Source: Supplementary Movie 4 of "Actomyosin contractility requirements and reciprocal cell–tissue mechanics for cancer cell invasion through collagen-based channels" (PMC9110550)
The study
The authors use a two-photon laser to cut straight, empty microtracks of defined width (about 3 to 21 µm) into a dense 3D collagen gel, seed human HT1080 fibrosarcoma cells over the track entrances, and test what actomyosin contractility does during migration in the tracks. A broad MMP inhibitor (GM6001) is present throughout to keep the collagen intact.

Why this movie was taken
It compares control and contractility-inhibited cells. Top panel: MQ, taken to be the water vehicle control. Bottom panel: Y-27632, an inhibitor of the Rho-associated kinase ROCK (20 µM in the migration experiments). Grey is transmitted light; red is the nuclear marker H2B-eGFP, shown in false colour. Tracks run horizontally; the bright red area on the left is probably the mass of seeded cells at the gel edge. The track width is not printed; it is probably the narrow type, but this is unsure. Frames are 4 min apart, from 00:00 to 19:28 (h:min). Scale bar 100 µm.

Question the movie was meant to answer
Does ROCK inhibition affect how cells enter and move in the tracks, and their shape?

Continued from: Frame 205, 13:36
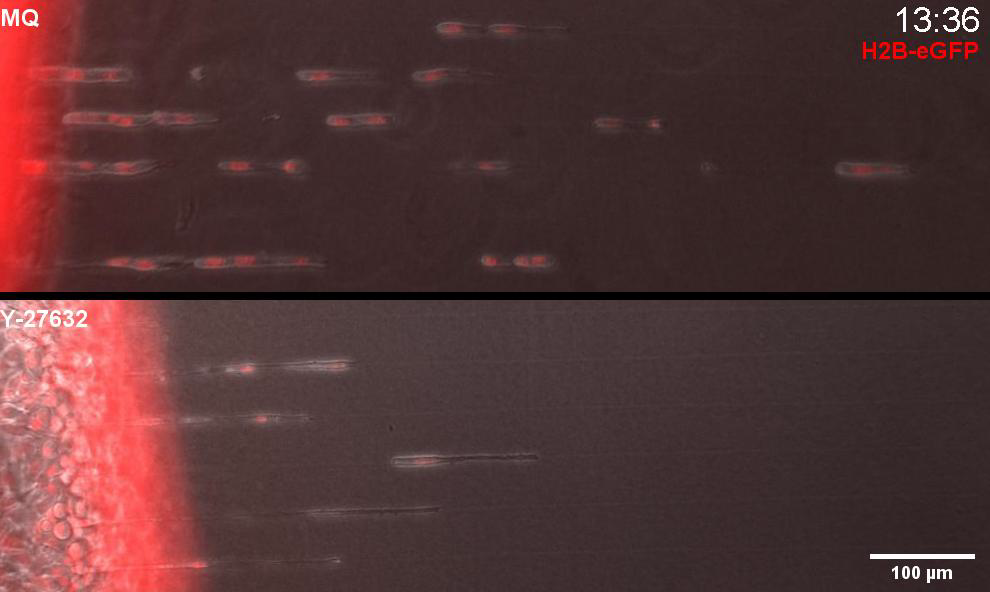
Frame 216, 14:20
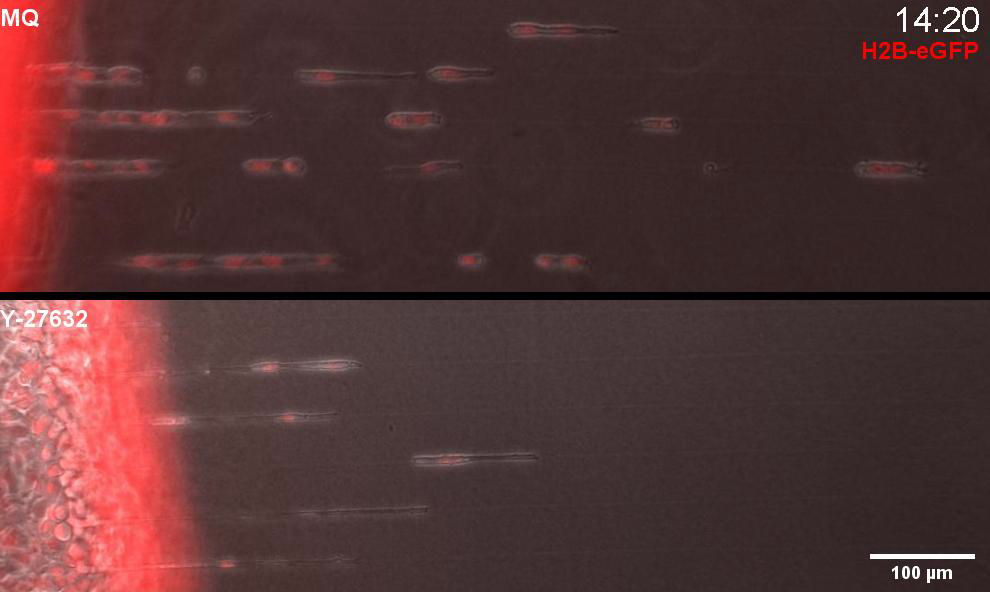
The control cells are sorting into separate units as some restart and others reverse. The stalled leading group splits from about 13:52: two cells advance about 30 µm while the rear one, now compact, backs up about 15–20 µm, so cells in one jam can take opposite directions. The reversing cell continues about 50 µm toward the entrance. The rounded cell holds its place even after its follower reaches it, and the uppermost follower joins its leader. Another control cell extends its front about 35 µm while its nucleus and rear stay put, reaching roughly 110 µm, so front–rear mismatch is not unique to ROCK inhibition.

In the upper Y-27632 track, a follower with a bright nucleus closes on its dimmer leader, moving about 24 µm. From about 14:04 the leader's nucleus stops and drifts back several micrometres, so it turns while the nuclei are still about 70 µm apart, though the follower's thin front may already touch it. The deeper cell is in a recovery phase: its rear and nucleus advance about 21 µm (0.5 µm/min) while its tip stays put, probably through residual contractility or stored tension. The lowest cell carries its nucleus about 27 µm out of the bright zone, and another nucleus appears at the edge in the second track. The long process gains nothing and still shows no nucleus.

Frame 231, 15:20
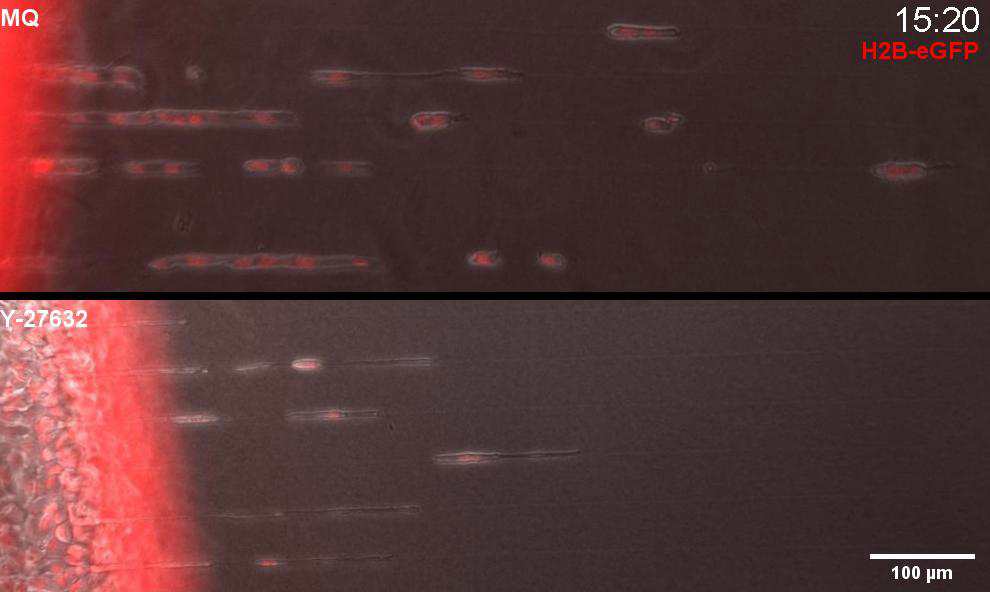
Two ROCK-inhibited cells are meeting head to tail in one narrow track. The bright-nucleus follower keeps moving inward while the dim-nucleus leader keeps moving back, until their nuclei overlap in one compact body by about 15:12. A front beyond them meanwhile gains about 70 µm (1.1 µm/min); it emerges past the retreating leader as the follower arrives, so it is more likely the follower's front slipping alongside than fast protrusion by a cell whose nucleus goes the wrong way. The deeper Y-27632 cell advances its tip about 40 µm but its rear only 20 µm, stretching back to nearly 140 µm, so its earlier recovery was one phase of a slow cycle. Elsewhere, two nuclei advance 30–45 µm in step with their tips. The long process retracts slightly, still without a clear nucleus, and a second thin extension withdraws about 30 µm from its rear toward the entrance, leaving it nearly detached.

The control cells keep reshuffling. The uppermost pair retracts its rear about 90 µm and shortens by a third, fitting strong contraction. The reversing cell covers another 80 µm, approaching the still-rounded cell. In the lowest track, the middle cell leaves its front partner and rejoins the compact rear cell, while two cells separate from the file at the edge in the reverser's track.

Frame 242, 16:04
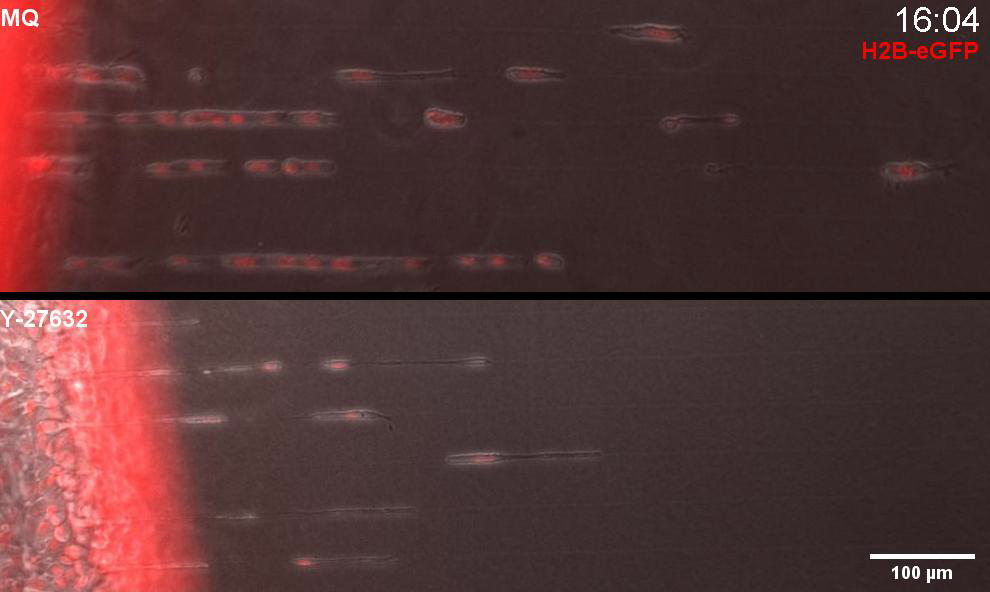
Two ROCK-inhibited cells appear to have passed each other inside one track. When the overlapping nuclei separate from about 15:28, the brighter one leaves inward by about 30 µm while its tip gains 55 µm (1.25 µm/min), and the dimmer one leaves toward the entrance by roughly 35 µm. Before contact the bright nucleus was the follower and the dim one the leader, so each keeps the direction it had and the two have exchanged places. Division does not fit, since both nuclei were already present with these brightnesses. In head-on collisions of neural crest cells on narrow stripes, such walk-pasts are rare beside reversals (PMC5161303). Their thin shape probably leaves room. The lowest cell carries its nucleus about 30 µm toward a stationary tip, and the deeper cell gains about 20 µm at its tip and 11 µm at its rear. The long process makes no progress, while the extension behind it withdraws another 25 µm.

Among control cells, contact is stopping some and not others. The reversing cell meets the rounded cell by about 15:44 and packs against it, losing most of its speed. In the lowest track, the large file advances about 50 µm, closing on the leading group, as two more cells enter behind. Elsewhere, a lead cell pulls clear of its partner, while the deepest unit nearly stalls with its two nuclei overlapping.

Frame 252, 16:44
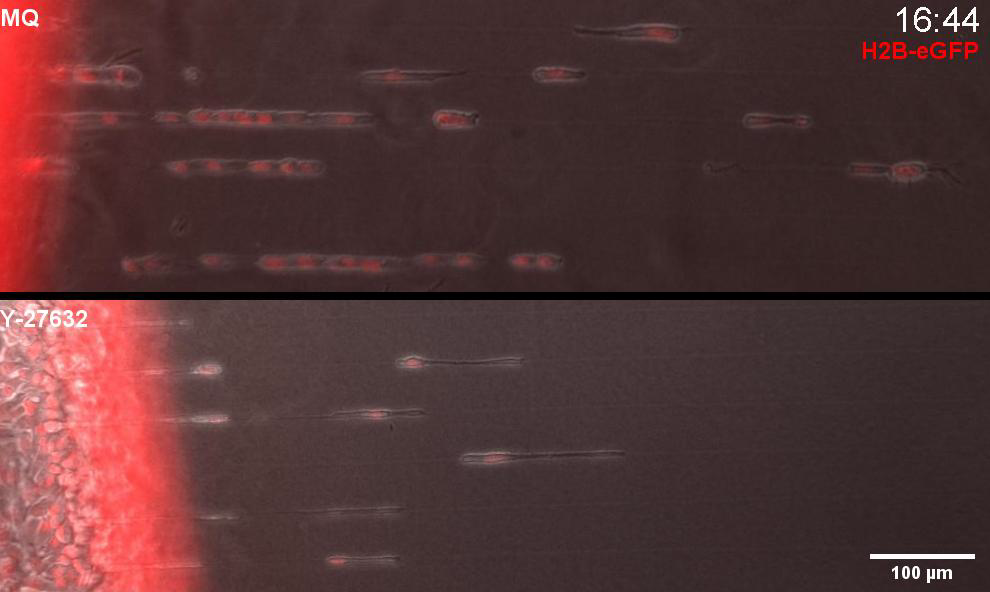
ROCK-inhibited cells can transport their bodies at control-like speed. After passing each other, the two upper Y-27632 cells move apart. The former follower carries its bright nucleus and blunt rear about 70 µm inward (1.8 µm/min) while its tip gains only about 30 µm. The former leader takes its nucleus about 60 µm toward the entrance, shortening into a compact body, so its reversal persists. Residual myosin activity or tension stored in the long processes probably drives this. The lowest cell similarly moves its nucleus about 30 µm toward a stationary tip. The deeper cell differs: its tip gains about 23 µm and its rear 13 µm, stretching it beyond 150 µm. The long process retracts 10–15 µm.

Control cells also change places. In the deepest unit, the dimmer nucleus, in front until about 15:36, emerges behind the brighter one by about 16:16 and moves on toward the entrance, so it is an existing cell that slid past its partner rather than a new or dividing one. The reverser's group is joined from behind by two cells and yields slightly backward. In the lowest track, a middle nucleus joins a lead cell that does not advance. The uppermost pair extends a thin process backward, perhaps starting to repolarise.

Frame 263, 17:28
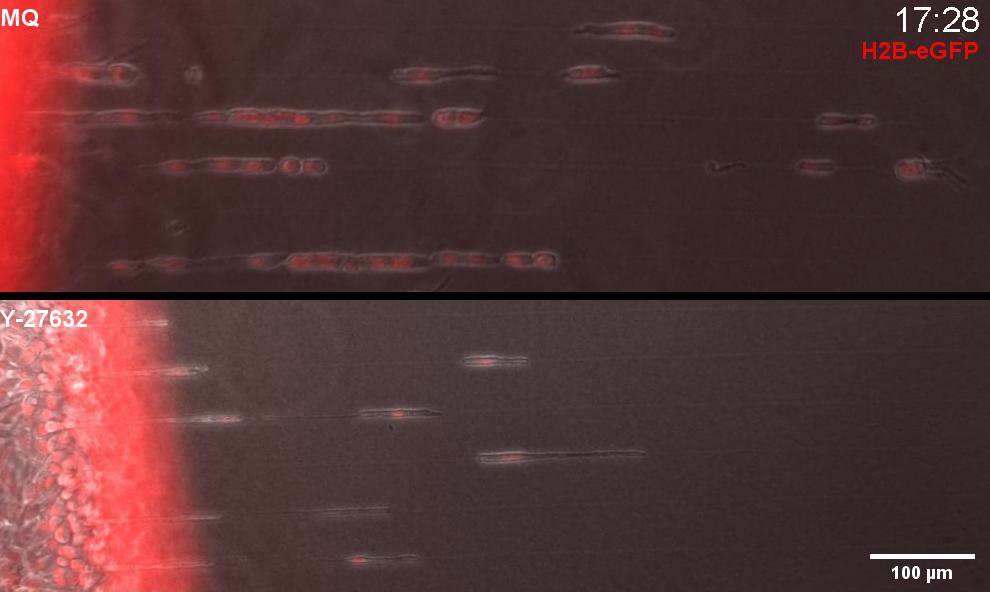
ROCK-inhibited cells can retract long fronts almost completely into short bodies. The leading upper Y-27632 cell moves its nucleus about 70 µm (1.6 µm/min) and its rear about 60 µm while its tip barely gains, roughly halving its length; residual myosin activity or stored tension could do this. Its reversed neighbour continues back to the bright zone and leaves granular remnants without a visible nucleus at the edge. The deeper cell moves both ends only 17–20 µm, staying near 160 µm long, and the lowest moves nucleus and tip together about 20 µm. Three processes without visible nuclei shorten, so protrusions without bodies tend not to persist.

Among control cells, the dim-nucleus cell behind the deepest one separates fully and moves about 50 µm toward the entrance, so all three nuclei of the original strand have now gone separate ways. In the reverser's file, the long-stalled compact cell bulges into a sphere set off by sharp borders on both sides from about 17:12; its nucleus stays single, so squeezing between neighbours or cortical contraction fits better than mitosis. The uppermost nucleus shifts backward into its trailing process, supporting repolarisation. Two long files advance into stationary cells and pack behind them.

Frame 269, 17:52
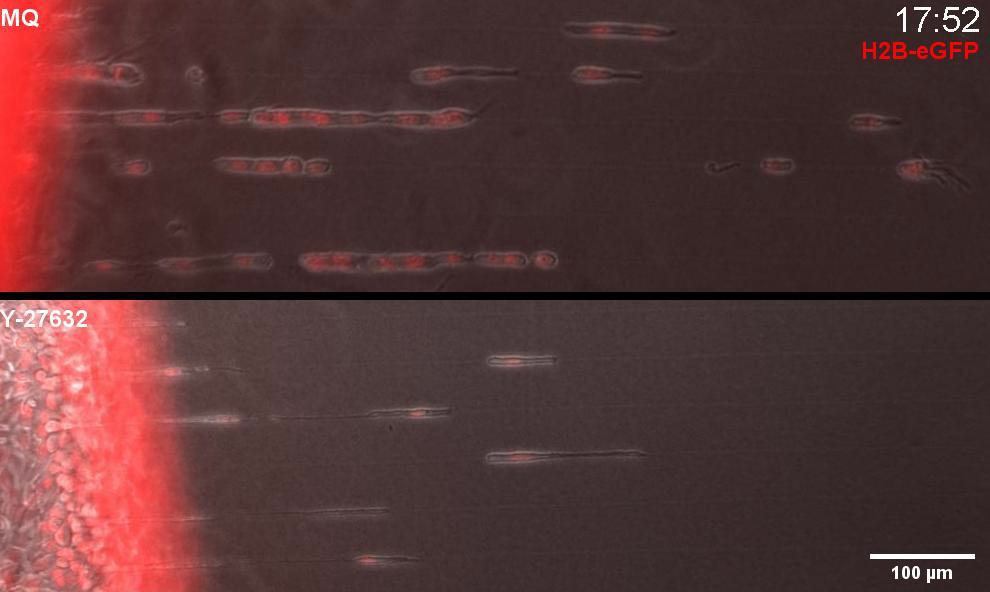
The ROCK-inhibited cells now range from well-coordinated movement to nearly stalled. The leading upper Y-27632 cell, after halving its length, keeps that compact shape and moves both ends about 25 µm (1 µm/min), so residual contractility can match protrusion in a short cell. Its reversed neighbour draws its nucleus back slightly while a thin process extends about 30 µm inward from the remnants ahead of it, so nucleus and protrusion remain uncoupled. The deeper cell pulls its rear in about 9 µm behind a stationary tip, and the long process stays put.

Control cells keep leaving crowded files. In the reverser's file, the rearmost cell extends a process backward, detaches by about 17:44 and travels roughly 38 µm toward the entrance. The compact cell ahead of it stays rounded behind a sharp border, with no chromosome separation in 40 min, which weakens the mitosis reading further. The deep dim-nucleus cell continues back another 30–35 µm, while one long file closes onto the pair ahead without pushing it forward.

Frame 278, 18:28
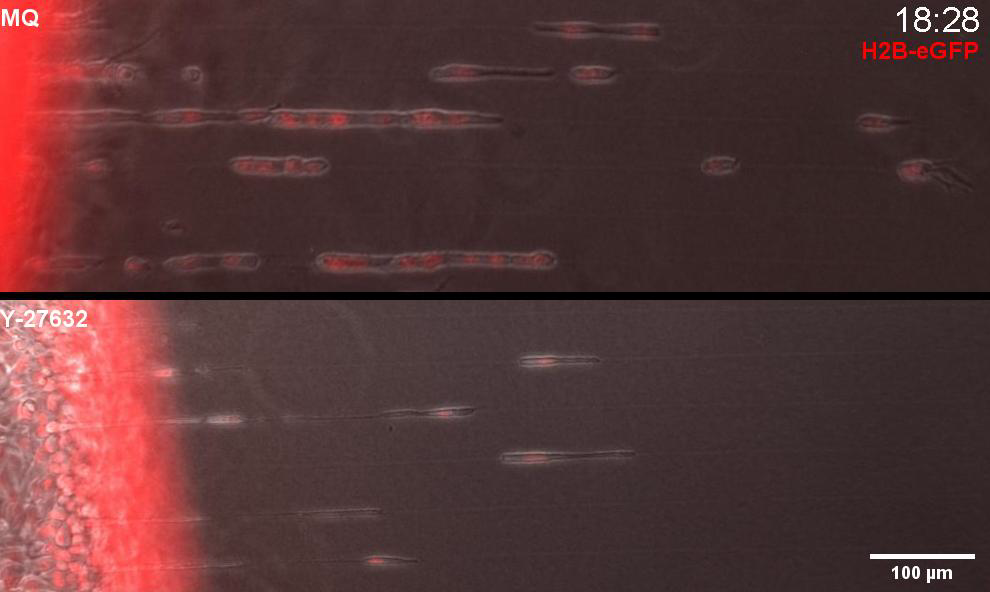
The ROCK-inhibited cells again differ in which end moves. The deeper Y-27632 cell advances its rear about 15 µm while its tip wavers by several micrometres without lasting withdrawal, so it shortens mainly from behind, much as in its earlier recovery; residual contraction or stored tension could pull the rear in. The leading upper cell moves its nucleus about 31 µm and its tip 40 µm, while another keeps nucleus and tip in step over about 25 µm. The long process shortens slightly, still without a visible nucleus.

Among control cells, the uppermost pair reverses outright, both nuclei shifting about 10–30 µm back, which confirms repolarisation. The deep reversing cell covers about 55 µm (1.5 µm/min) to the hooked fragment, which is then no longer separately visible; overlap, displacement or uptake could explain this. In the reverser's file, the rounded compact cell loses its sharp borders and packs flush with its neighbours, still with one nucleus. One long file advances its front about 30 µm as a rear cell joins. In the lowest track, the rounded leader re-joins a compacting file, while a cell nearer the entrance advances and then rounds up.

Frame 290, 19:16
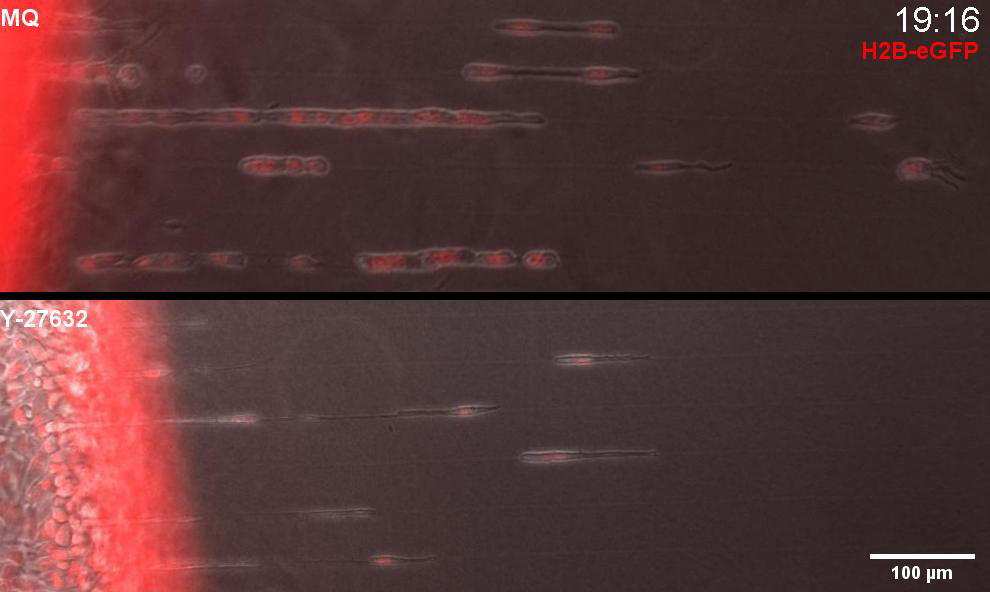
The ROCK-inhibited cells are advancing again, with fronts slightly outrunning bodies. The deeper Y-27632 cell moves its rear about 16 µm and its tip a little more, ending its stretch of rear-only movement. The leading upper cell gains about 48 µm at its tip and 35 µm at its rear (0.7 µm/min); the lowest again extends its tip (19 µm) more than its nucleus (8 µm). The reversed neighbour edges its nucleus farther back, and the long process retracts slightly, so it still does not lead to visible nuclear entry.

The control cells keep sorting into new groups. The uppermost pair retreats intact by about 35 µm. In the deep reverser, the nucleus moves roughly 55–60 µm toward the entrance at a steady 1.2 µm/min, while a wavy tail stays near its old position, probably still anchored or incorporating the hooked fragment. A follower reaches its leader, which extends a fresh front. The longest file advances about 40 µm and its rear leaves the edge. In the lowest track, a nucleated cell drops off the compacting file and drifts backward: neighbours can separate without stable adhesion.

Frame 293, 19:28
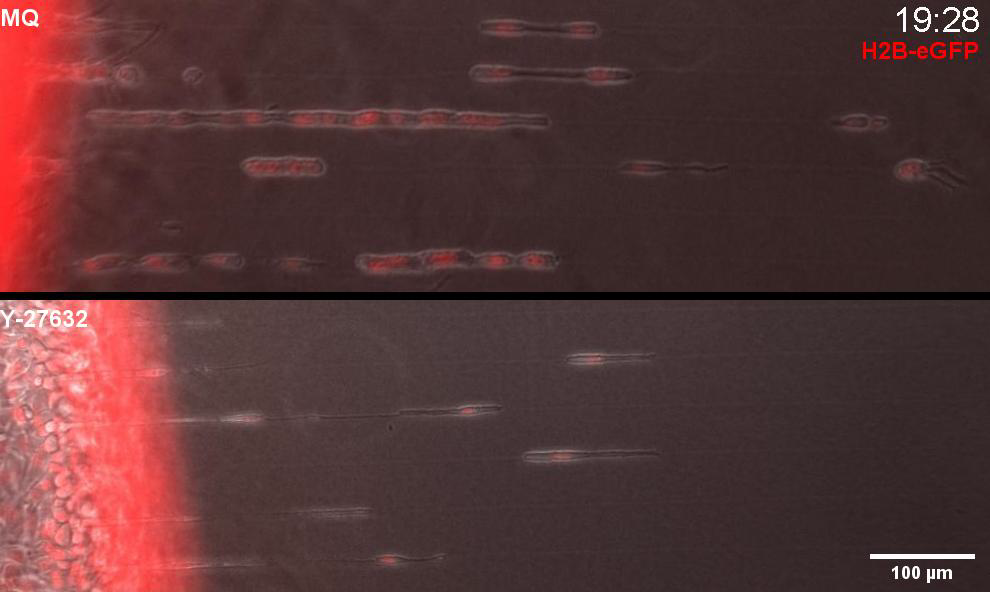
The ROCK-inhibited cells are still moving, and still not in one consistent way. The leading upper Y-27632 cell brings its nucleus and rear forward about 10 µm (0.9 µm/min) while its tip gains only about 5 µm. The lowest cell does the reverse, extending its tip about 10 µm ahead of a nucleus that moves 5 µm. The deeper cell nearly pauses at about 130 µm long, and the long process remains without a visible nucleus.

Among control cells, the uppermost pair retreats another 13–20 µm and the deep reverser's nucleus about 14 µm, its wavy tail lagging behind. The lone cell ahead of the longest file also shifts toward the entrance, pinching into two lobes.

By the end, these fields favour ROCK inhibition delaying body entry and yielding thin, long-fronted cells rather than preventing migration. The likely reason is spared protrusion with weakened contraction. Speeds overlap, though, and unequal seeding could contribute to the fewer entries.

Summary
HT1080 cells invade tracks by extending a front, moving the nucleus along and retracting the rear; from other work, ROCK-driven myosin II supports the last two steps. At 00:00 control cells are already inside. By 00:52 a strand advances at about 1 µm/min with front and rear in step, then cycles between stretching and shortening; it resolves into three nuclei (06:12), splits (12:00), and two of its three cells turn back (12:56, 16:44). Other control cells form files that jam, restart (04:28, 11:04) and reverse (18:28).

Under Y-27632, no cell is visible in the gel at first. Thin processes enter from about 01:08, before any visible nucleus, and the first body clears the bright edge by about 06:12. The deeper cell then repeatedly extends ahead of its nucleus, reaching about 160 µm long (17:28). Transport persists: one cell, after passing its neighbour, carries its nucleus at 1.6–1.8 µm/min between 16:04 and 17:28, halving its length. This fits spared protrusion, probably actin-driven, with weakened but not abolished contraction.

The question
Partly. ROCK inhibition does not prevent entry or movement: Y-27632 cells are inside at 08:00, and the deeper one keeps advancing through 19:28. Shape differs most clearly: inhibited cells are mostly thin, with long fronts ahead of the nucleus (12:56, 16:44), whereas many control cells are blunter and broader. Entry appears later and rarer, with about five clear nuclei in the gel at 19:28 against many more in controls. The starting fields already differ at 00:00, so seeding could contribute, but the paper's companion movie in wider tracks shows the same control head start and the same thin inhibited shapes. Speed is unresolved: the deeper inhibited cell often moves at 0.3–0.6 µm/min, but ranges overlap, and control cells also stall. One field per condition, with the exact track width unprinted, cannot settle it.

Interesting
1. Cells reverse and pass each other inside narrow tracks. Under Y-27632, a dim-nucleus leader turns back from 14:04, before the nuclei meet, and a bright-nucleus follower slides past it (15:12–15:28); a control cell similarly moves from ahead of to behind its partner (15:36–16:16). Nuclear brightness identifies the cells, so this is fairly sure; what triggers the turn is not. In neural crest cells on narrow stripes, walk-past is rare (PMC5161303). Test: two-colour cells with a RhoA or Rac1 activity reporter, isolated and paired.

2. Control cells leave small bodies with no visible nucleus (03:24, 07:28, 12:20), two of them near side branches. These are probably protrusions or rears anchored in collagen and torn off by contraction. Granular remnants beside a reversed Y-27632 cell (17:28) mean this is not clearly specific to controls. Moderately sure. Test: membrane label with collagen reflection imaging, plus blebbistatin.

3. One Y-27632 process lies well beyond the edge with no H2B-eGFP signal (12:56–19:28). After a second extension withdraws from its rear toward the entrance (14:20–17:28), it remains nearly detached and slowly shortens. It could be a nucleus-free fragment, an unlabelled cell or one with a faint tether to a body behind. Low confidence. Test: DNA dye and membrane label, then laser cutting of any tether.

